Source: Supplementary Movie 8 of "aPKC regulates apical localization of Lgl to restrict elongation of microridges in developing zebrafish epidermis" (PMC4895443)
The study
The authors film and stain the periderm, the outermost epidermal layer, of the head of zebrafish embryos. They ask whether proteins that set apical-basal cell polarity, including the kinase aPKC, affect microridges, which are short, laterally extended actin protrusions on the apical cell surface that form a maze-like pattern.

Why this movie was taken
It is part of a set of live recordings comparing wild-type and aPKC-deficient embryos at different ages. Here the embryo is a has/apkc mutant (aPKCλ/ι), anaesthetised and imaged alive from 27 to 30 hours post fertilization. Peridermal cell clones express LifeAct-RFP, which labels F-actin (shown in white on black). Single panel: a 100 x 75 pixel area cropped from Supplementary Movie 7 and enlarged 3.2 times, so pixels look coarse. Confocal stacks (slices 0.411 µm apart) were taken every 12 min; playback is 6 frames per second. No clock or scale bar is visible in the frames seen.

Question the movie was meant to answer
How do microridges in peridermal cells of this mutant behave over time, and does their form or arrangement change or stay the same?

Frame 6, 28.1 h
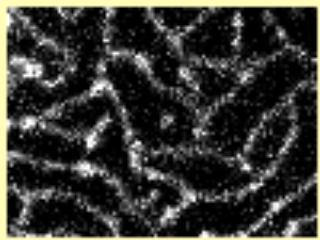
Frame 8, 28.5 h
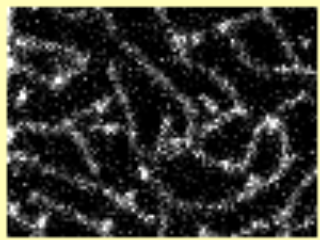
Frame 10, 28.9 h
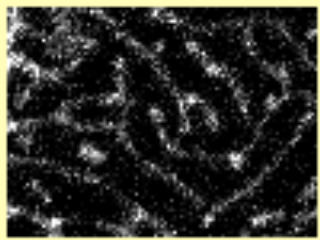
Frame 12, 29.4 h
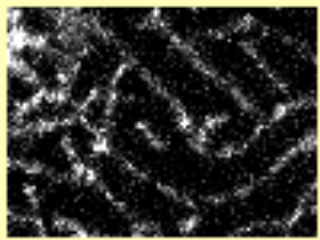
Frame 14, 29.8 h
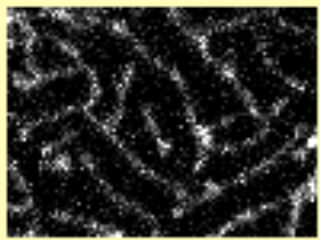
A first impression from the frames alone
The same ridge contacts break and re-form at the same places, as if the network remembers its junctions. Seen: the descending branch joins the upper ridge at a bright junction at 28.1 h, ends freely at 28.3-28.5 h, is joined at 28.7 h, is separate at 28.9 h, is joined again at 29.4-29.6 h and is free at 29.8-30.0 h. The foot of the lower V is attached at 28.9-29.1 h, a separate focus at 29.4 h, attached at 29.6 h, and separate again at 29.8-30.0 h. The notes treat these as partner swaps spread across the network, but some look like one contact flickering. Inference: something may persist at the site when the F-actin link is lost, such as a low membrane fold, a keratin core or a local actin nucleator. The mutant could then be less disordered than link counts suggest. Established: keratins stabilise microridges in wild-type periderm (PMC7535935). Limits: these are two sites in one crop, sampled every 12 min.

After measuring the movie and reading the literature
Skin ridge links flicker; some change partners
In one movie of an aPKC-mutant fish embryo, tiny actin ridges on skin cells break and rejoin nearby, but one of the three rejoinings seen at two sites was with a different partner, and the weak tendency to rejoin also appears in one wild-type movie and is about half accounted for by the whole pattern changing slowly.

The decisive tests, a keratin, periplakin or membrane marker beside LifeAct and fast imaging of the mutant, cannot be run on these movies. The cause is therefore untested.

Microridges are actin walls on the surface of fish skin cells. The first reader saw two ridge contacts in an aPKC mutant break and re-form in place, and suggested that something other than actin remembers the junction.

The flicker is partly there. I compared the weakest point between each tip and its neighbour with ridges that look unbroken. The branch is linked at frames 5-6, open at 7-8, linked at 9, open at 10, linked at 11, doubtful at 12-13, open at 14-15. The foot is linked at 10-11, marginally open at 12, linked at 13-14, open at 15. Frame 12 of the branch was called joined and frame 14 of the foot separate; neither holds.

That makes three re-formations. In one, the branch leaves a left-going ridge and meets the upper diagonal ridge 9-14 native pixels away. In one it returns to the same neighbourhood. The third, at the foot, crosses a gap barely below noise, and the foot then slides to the left arm of the V (by eye).

I then asked whether gaps close more often if closed one frame earlier, matching length and darkness. In Movie 7, which contains this crop, 0.48 of 915 previously linked gaps closed, against 0.36 expected (difference 0.07-0.16). In the one wild-type movie, 0.36 of 342 against 0.22 (0.08-0.21). So no mutant-specific effect is evident. In deep gaps the excess stays in the mutant but includes zero in wild type. Intervals come from resampling regions in one movie, not embryos.

Controls cut both ways. In the mutant, dark pixels not chosen as junctions recover preferentially too, by 0.07. Synthetic patterns with the mutant's slow decay and no junction rule give 0.05-0.06. So about half the mutant excess is pattern-wide. Memoryless patterns give about zero overall but +0.08 in deep gaps in one run (53 gaps), so the deep-gap result is weak. In wild type the pixel control gives only 0.04 and no surrogate was tuned to it, so its excess is less well explained. The remainder could be tips staying near partners, imperfect matching or a scaffold.

In the aPKC morphant filmed every 30 s, patch correlation falls from 0.93 at 0.5 min to 0.61 at 12 min, so much may happen between frames.

The source paper calls mutant ridges long but dynamic and shows hourly stills (Fig 1g); I did not view its supplementary figures. PMC4309568 already describes bending, merging and breaking.

Verdict: probably ordinary remodelling with a weak return bias. Junction memory is neither shown nor excluded.

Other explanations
1. A persistent scaffold (keratin, periplakin, membrane fold) marks lost junctions, about 12%. For: residual excess over pattern persistence; keratin pattern outlasts ridge actin after Arp2/3 inhibition (PMC7535935). Against: 1 of 3 re-formations was elsewhere; the deep-gap excess in wild type includes zero; a memoryless surrogate gives +0.08 in its deep gaps (53 gaps), so the deep-gap test is biased or noisy by that much; the generic-pixel interval overlaps the junction interval (0.04-0.10 and 0.07-0.16). Untested: only LifeAct is imaged. 
2. Apparent gaps in ridges never broken (shot noise, bleaching, focus), about 15% as the main cause. For: 40% dimming; foot f12 and branch f12-13 sit near the floor; the excess is clearest where shallow gaps are included. Against: branch f7-8, f10, f14-15 are deep; in Movie 7 the excess stays in the deep gaps (+0.14, CI 0.05-0.23). 
3. Mutant-specific hidden order, about 3%. Against: the one wild-type movie shows a similar excess. One movie per genotype cannot exclude a small difference.

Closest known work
Nearest: PMC4309568 (opened): live larval microridges constantly shift by bending, merging and breaking, overall pattern maintained, shown at 2-min steps, 2.5 dpf. Same behaviour. Left as new: only a matched return rate for lost links, in one mutant and one wild-type movie at 27-30 hpf. 
PMC10238495 (opened): quantified merging, splitting, periodic extension and compression, and actin clusters linked to local rearrangement; no per-junction return rate in passages read. 
PMC7535935 (opened): keratin pattern retained after Arp2/3 inhibition; membrane topology retained with Krt17-GFP overexpressed; periplakin seen before F-actin coalesces. A possible scaffold, tested by drug and cytokinesis, not spontaneous breaks. 
PMC6704121 (opened): keratin filaments enter microridges by EM; static. 
PMC4895443 (source, opened). A paper on myosin minifilaments in microridge fission and fusion, cited as ref. 13 of PMC10238495, was not found by search and not opened; it may cover more.

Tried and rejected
Path scripts in checks had badly placed endpoints, with wandering paths, and one crashed; replaced by a check. They disagree on the branch at f5-6. 
A simple relink comparison left gap length and depth unmatched and counted facing tips twice; replaced by a check. The matched test used one link threshold (0.5) only. 
Memoryless surrogates lacked the long-lag correlation of the movie; replaced by two-timescale ones. A stronger slow part (w=0.5) gives +0.12, equal to the movie, but is too persistent (0.48 and 0.42 at 24 and 48 min). 
Results against a junction excess: main crop, gaps below 0, 11 informative gaps, CI -0.2 to 0.86; Movie 4, gaps below 0, 0.00 against 0.06 (6 gaps); Movie 3 deep gaps, CIs include zero. 
Results against a pattern-wide cause: generic pixels in the main crop show no effect (+0.01, CI -0.08 to 0.12), and darker ones in wild type have a CI that includes zero (-0.01 to 0.06).

